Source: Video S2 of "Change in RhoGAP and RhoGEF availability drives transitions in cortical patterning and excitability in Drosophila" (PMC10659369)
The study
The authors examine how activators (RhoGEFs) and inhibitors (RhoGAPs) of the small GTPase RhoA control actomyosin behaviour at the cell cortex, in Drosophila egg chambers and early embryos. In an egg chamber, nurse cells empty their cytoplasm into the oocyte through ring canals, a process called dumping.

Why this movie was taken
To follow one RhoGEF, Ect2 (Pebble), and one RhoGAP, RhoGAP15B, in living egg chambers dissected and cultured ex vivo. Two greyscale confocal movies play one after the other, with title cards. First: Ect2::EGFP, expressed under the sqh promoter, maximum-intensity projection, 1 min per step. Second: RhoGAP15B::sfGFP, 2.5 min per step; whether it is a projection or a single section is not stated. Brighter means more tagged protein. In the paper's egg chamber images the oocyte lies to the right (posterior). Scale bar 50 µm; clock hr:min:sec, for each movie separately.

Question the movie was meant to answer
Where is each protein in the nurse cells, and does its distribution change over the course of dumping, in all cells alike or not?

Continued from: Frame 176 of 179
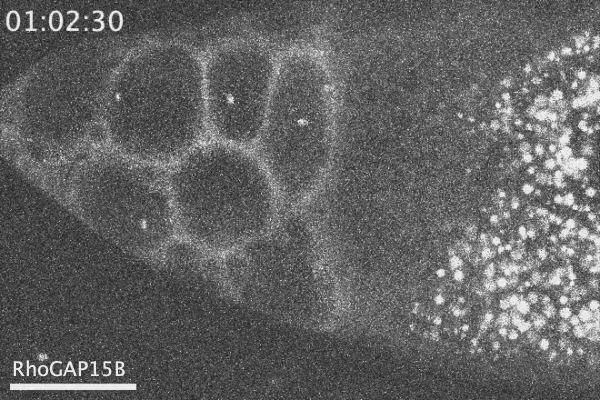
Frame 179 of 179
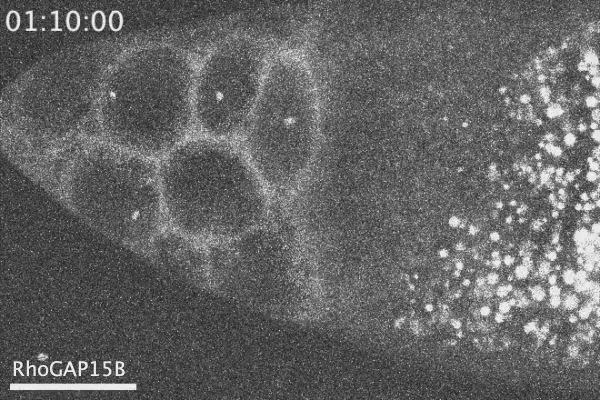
Dumping is slowing but unfinished when the sequence ends. The nurse cell–oocyte border advances about 6–7 µm in 7.5 min, under 1 µm/min, so the pressure or tension driving transfer may be running down, or flow through the ring canals may be meeting more resistance. The posterior and dorsal cells narrow by only 1–3 µm, and the ventral central cell flattens slightly, becoming more angular. Most of the advance is these cells shifting anteriorly together, so the anterior cells, or cells outside this view, probably supply much of the remaining volume.

RhoGAP15B remains along the cortex of every clear nurse cell as a broad, continuous border, without a resolved pulse or wave. The posterior cell stays hazier. Persistent restraint of RhoA is therefore plausible, while Ect2 appeared to be released cell by cell, but neither movie measures RhoA activity.

In the oocyte, dorsal yolk retreats further posteriorly while ventral yolk edges anteriorly, continuing the uneven redistribution.

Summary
Nurse cells empty their cytoplasm into the oocyte through ring canals while RhoA regulators tune cortical contractility. At 0:00 the nurse cells held Ect2 mainly in their nuclei. A dorsal posterior cell released it at about 0:29–0:42. In the other cells release was gradual, taking roughly 30 min each: the cytoplasm brightened from about 0:40 in the large posterior cell and the central pair, from about 1:00 in the next anterior cell and from about 1:25 in the foremost cell. Nuclear outlines were lost at about 1:01, 1:08–1:14, 1:25–1:35 and 1:46–1:59. Meanwhile the follicle front advanced about 90 µm between 1:01 and 1:59, as expected over a filling oocyte. Shortening also moved forward, and the foremost cell shortened, by only about 2 µm, after most of its Ect2 had leaked. Between 1:40 and 1:50 the border between the dorsal central cell and its anterior neighbour disappeared, leaving one smooth outline; the two cells had probably opened into each other.

In the second chamber, the nurse cells held RhoGAP15B at the cortex from 0:00. They rounded and shrank as nuclear signal faded cell by cell (about 0:15–0:45), and their borders became brighter and broader by 1:02. Transfer slowed by 1:10 but was unfinished.

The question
The movie answers this partly. Ect2 clearly changes: nuclear (frames 16–39), then largely cytoplasmic, cell by cell and roughly from the oocyte end forward (frames 58–128). Frame 106 shows the asynchrony best, with the foremost nucleus still full while its neighbours are hazy. Two borders measured along that sequence rise about twofold above the cytoplasm beside them as their cells release, the central one from about 0:42 to 1:01 and the foremost one from about 1:35 to 1:49. Some Ect2 therefore probably reaches the cortex, but stretched follicle cells could contribute.

RhoGAP15B is cortical throughout, with a weaker nuclear pool (frame 151). The border strengthens in all clear cells (frames 163–179), while nuclear loss is asynchronous: first in a small central cell, last in the posterior cell, although a second cell beside the oocyte had no bounded nucleus from the start. The exit resembles Ect2's, but a posterior-first order is not clear among these cells. No wave of either protein is resolved. Each was seen in one chamber, without a RhoA activity or membrane marker.

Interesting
1. The foremost cell leaks nuclear Ect2 from about 1:25–1:35 but shortens measurably only after 1:52. Release could prepare a cell for contraction, or simply accompany envelope breakdown. The order is fairly sure in this chamber, the causal link unknown. Imaging an inert nuclear fluorescent protein with Ect2 would show whether leakage is general; tethering Ect2 in the nucleus would test whether release is needed.

2. The foremost nucleus is squeezed into a half-moon, then nearly a triangle, for at least ten minutes before fading. In confined migrating cells, nuclear envelope rupture lets Ect2 escape and raise contractility (PMC10802709); whether squeezing does this here is a guess. Lamin labelling, with lamin depletion or slowed flow, would test it.

3. Two nurse cells lose the border between them within about ten minutes late in dumping, and their joint outline then rounds. It might be a torn membrane, a fused one, or a border that slid out of the imaged depth. A membrane marker with full-depth stacks, together with a dye in one cell, would discriminate.

